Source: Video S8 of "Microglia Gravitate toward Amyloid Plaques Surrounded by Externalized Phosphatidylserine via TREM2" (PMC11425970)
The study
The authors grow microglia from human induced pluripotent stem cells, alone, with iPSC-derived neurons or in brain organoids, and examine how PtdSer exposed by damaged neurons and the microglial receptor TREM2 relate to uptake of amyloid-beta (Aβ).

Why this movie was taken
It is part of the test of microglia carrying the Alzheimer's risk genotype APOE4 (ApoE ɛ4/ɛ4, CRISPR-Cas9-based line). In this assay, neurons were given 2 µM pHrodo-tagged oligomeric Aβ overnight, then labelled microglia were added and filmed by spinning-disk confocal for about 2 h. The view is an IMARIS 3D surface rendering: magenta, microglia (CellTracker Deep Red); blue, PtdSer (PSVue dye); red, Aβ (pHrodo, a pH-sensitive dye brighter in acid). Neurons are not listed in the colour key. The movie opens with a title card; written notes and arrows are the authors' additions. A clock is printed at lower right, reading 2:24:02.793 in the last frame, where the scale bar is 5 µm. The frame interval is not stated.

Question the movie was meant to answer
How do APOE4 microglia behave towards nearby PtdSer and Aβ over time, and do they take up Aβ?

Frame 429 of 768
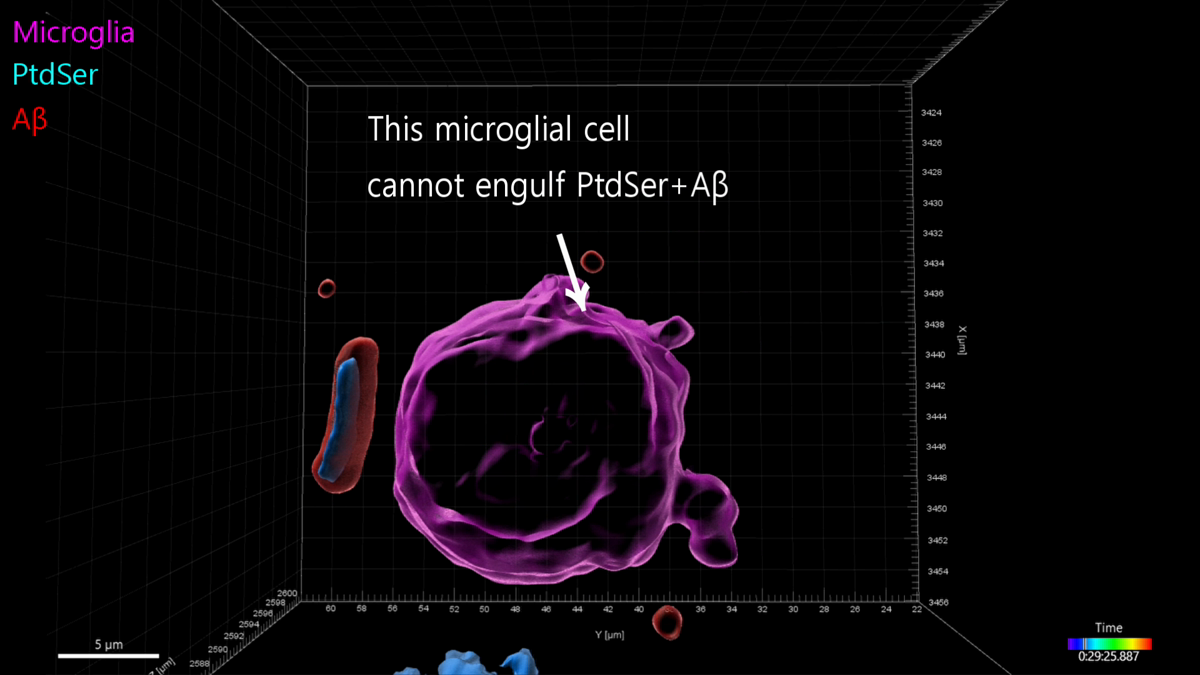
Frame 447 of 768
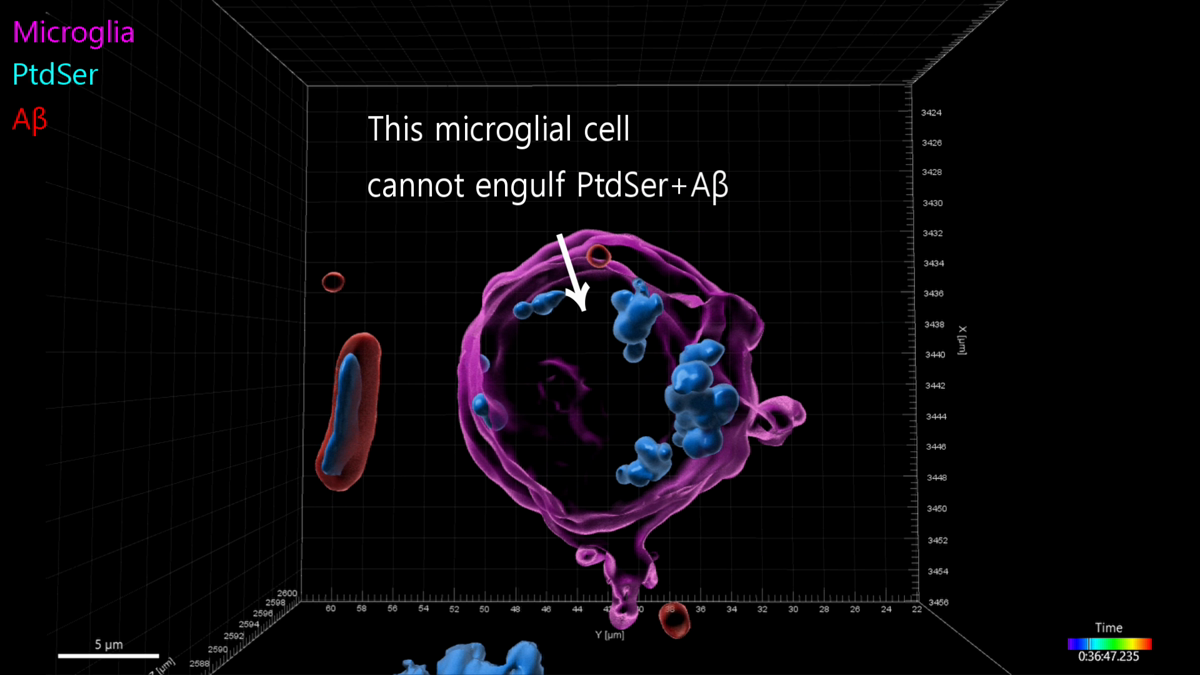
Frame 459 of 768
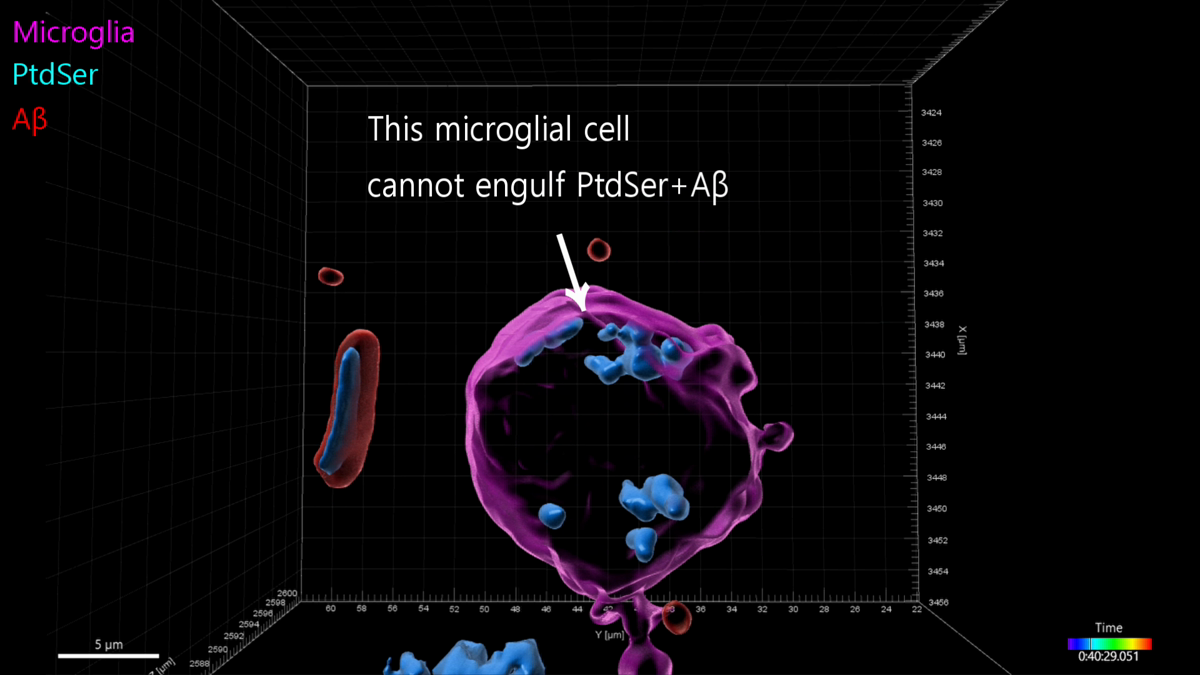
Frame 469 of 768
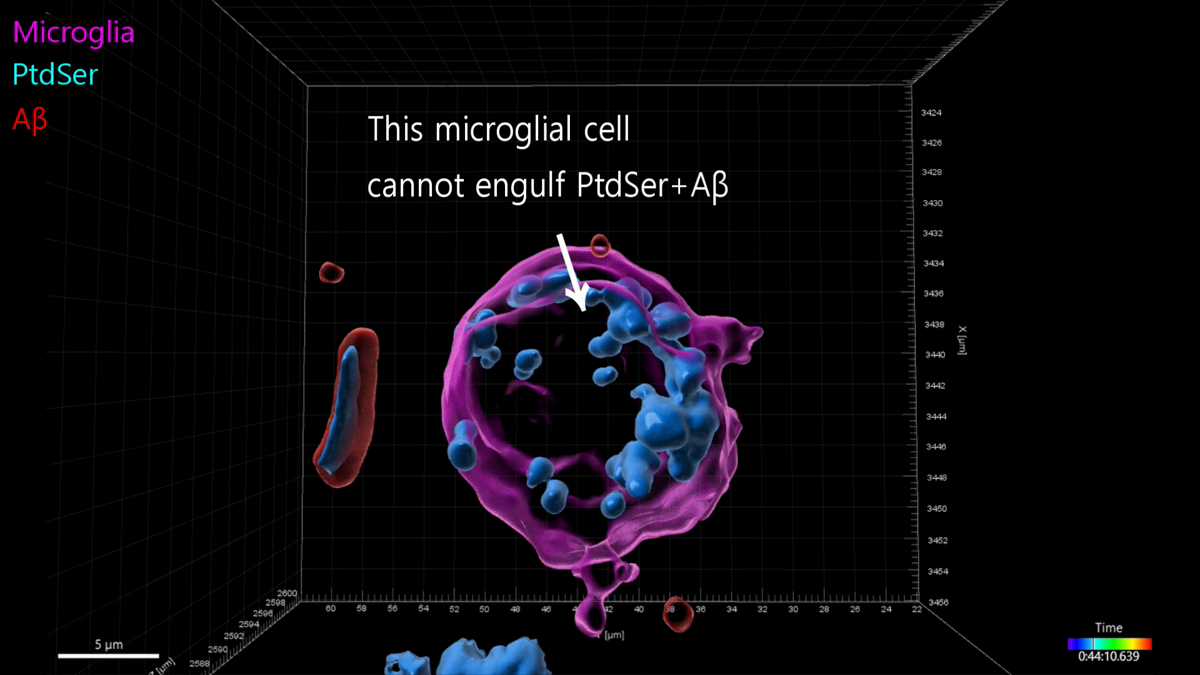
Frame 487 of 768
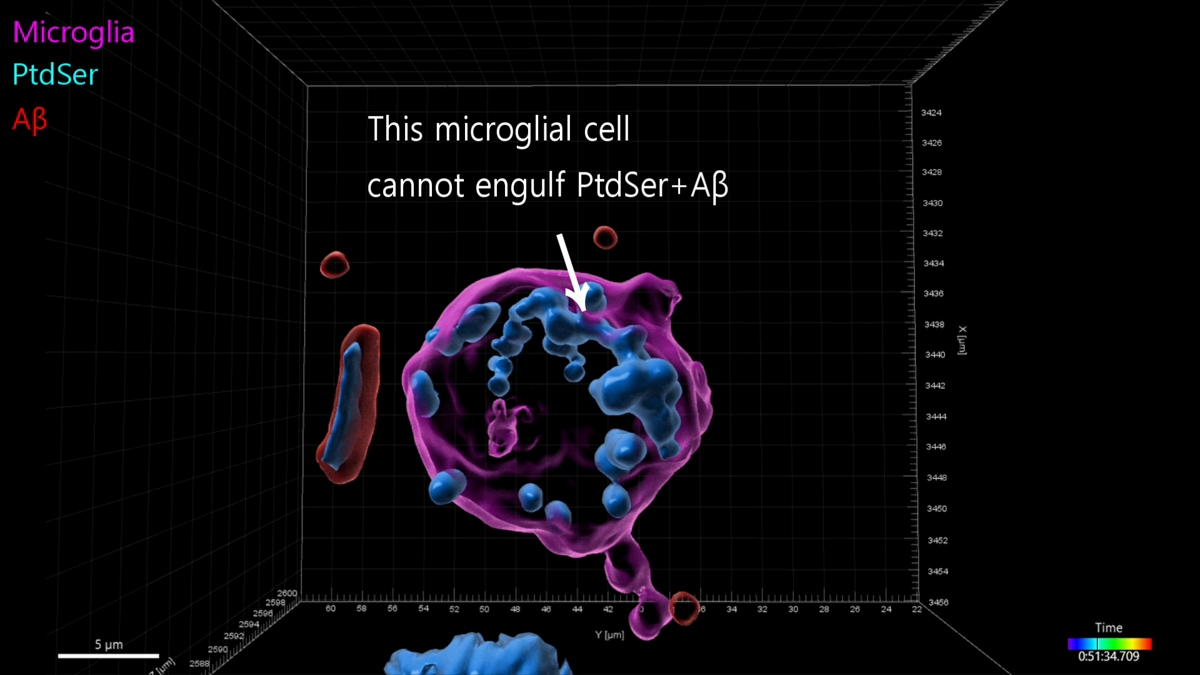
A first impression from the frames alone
PSVue builds up in the microglion during failed approaches, before it stops migrating and opens, with no visible pHrodo-Aβ. Seen: PSVue patches first appear within the outline at 33:07, during the first close approach. They form several clusters by 36:47 and a broken ring with a large far-side mass by 44:10 to 47:53. The cell then makes its second approach, stops migrating and shrinks. The flank opens only after 2 h. No sizeable PSVue object is seen entering, and no Aβ surface appears with the signal. Known: stressed phagocytes can expose their own PtdSer, and a PtdSer dye reaching internal membranes would also label them. Inference: the cell may itself be turning PtdSer-positive, and so a target for removal, rather than taking up PtdSer. That would confound use of PSVue inside microglia as an uptake readout. Earlier-eaten Aβ-free debris remains possible.

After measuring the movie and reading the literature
Lipid dye appears inside one dying microglion
In one filmed immune cell carrying an Alzheimer's risk gene, a dye meant to mark dying neurons appeared inside the cell's outline about an hour and a half before the cell opened, but the dye was in the medium throughout and the computer-drawn surfaces switch on and off, so the movie cannot tell whether the cell was dying, had eaten debris or had simply taken up dye.

No cause can be established from this movie: raw stacks, a microglia-only control, Annexin V and a viability dye are all missing, and everything below concerns one APOE4 cell seen as rendered surfaces.

What is seen. The microglion comes within about 1 µm of a PtdSer- and Aβ-bearing object, does not engulf it, stops moving, shrinks and opens. Blue PSVue surface is absent in its outline at 9 of 9 early time points, appears at 33 min in 726 pixels and peaks at 19,752 at 48 min, at first mostly on the far side. In three of four large cell movements the blue travels with the cell; in the first, while patches are still appearing, it does not match. Neuron lying beneath the cell is therefore unlikely. No Aβ surface accompanies the blue. After drift correction, arrest comes at about 52-55 min; the flank opens after two hours.

What needs correcting. At onset the blue forms an inner ring, with fewer pixels near the projected edge than cell area predicts. And the rendering is not quantitative: the network is missing at 81, 96 and 99 min, returns in similar form, and is missing from 107 min on; a mass outside the cell vanishes in one step near its peak. Selection alone does not explain the early blank, because small patches persist in three of three off frames, yet a signal drifting over threshold remains quite possible (about 35%).

What it may mean. PSVue stayed in the medium during filming, and blue came on at the target and the lower mass before it did in the cell. Dye loading of the cell's own endosomes is my leading guess (25%); its own PtdSer exposure is less likely (15%), since the ring is not peripheral and blue is low when the cell opens, the moment it should increase. Eaten Aβ-free debris is about 20%; its absence from TREM2-mutant cells in S6 favours that reading over dye loading. Blue-only patches occur in uptake-competent microglia in S4 and S5, so they do not mark failing APOE4 cells, and the whole sequence repeats in none of three other 4D movies.

In print. Fig. 6c shows the blue inside this cell at 60 and 92 min without comment in the passages read. Fig. S9 scores death by motility, with no dye. The nearest other paper opened, PMC10548173, follows PSVue on spines, not microglia. What remains is a caution: PSVue inside a microglion is not by itself evidence of engulfment.

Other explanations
1. Threshold, object selection or focus acting on a signal already present (about 35%, as main cause of the apparent onset). For: whole-network on/off in similar form; one-step loss of the lower mass; red satellites drift in parallel about 5 µm in x and y, and target red falls from 6,101 to 1,281 px with the shell looking cut open, which suggests (does not prove) axial drift. Against: small left-side patches remain in 3 of 3 switched-off time points up to 99 min, whereas 0 of 9 before 33 min have any; patches rise 5, 26, 17, 40. So object selection alone is insufficient; a signal crossing threshold is still possible.
2. Uptake of Aβ-free neuronal PtdSer debris, in small pieces or from below (about 20%). For: the microglia sit on PSVue-positive neurons; S5 microglia hold blue with Aβ; absence in TREM2-mutant S6 suits TREM2-dependent uptake. Against: no entry seen, many sites within about 11 min, though 3.7 min steps could miss it.
3. Neuronal PSVue under or over the cell (under 5%). Against: co-movement in 3 of 4 large steps.
Phototoxicity may drive any of these; there is no unexposed control, so it is untested.

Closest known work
Nearest: PMC11425970 (source, opened): Fig. 6c prints the same blue in the same cell; what is left is the timing, the flicker and the caution. PMC10548173 (opened, PSVue passages only): PSVue rises on dendritic spines over 45 min after Aβ oligomer; same dye and a gradual rise, but on neurons. Abstracts only, not opened: PMC6161320 (living tau neurons expose PtdSer and are eaten; neuron, not phagocyte), PMC10952257 (TREM2 R47H microglia, annexin V blocks neuronal loss), PMC6367443 (PSVue-550 labels dying photoreceptors), PMC10059271 (viable cells can expose PtdSer). In 9 searches I found no paper timing PSVue in a dying APOE4 microglion, but PtdSer exposure before death and endocytosis of medium dyes are established knowledge, so the absence means little.

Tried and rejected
Neuronal overlay: rejected by co-movement in 3 of 4 large steps. Object-selection artefact alone: insufficient, 3 of 3 off frames keep small patches and 0 of 9 early frames have any. Marginal ring at onset: rejected in projection. Arrest as stage drift: rejected after subtracting satellite motion. Using blue area as a dose or exact onset: rejected because of switching. Raw signal before 33 min: not recoverable. Coloured lines in Fig. 6c look like tracks and were not read as signal. S4 patches could lie on rather than inside the cell.

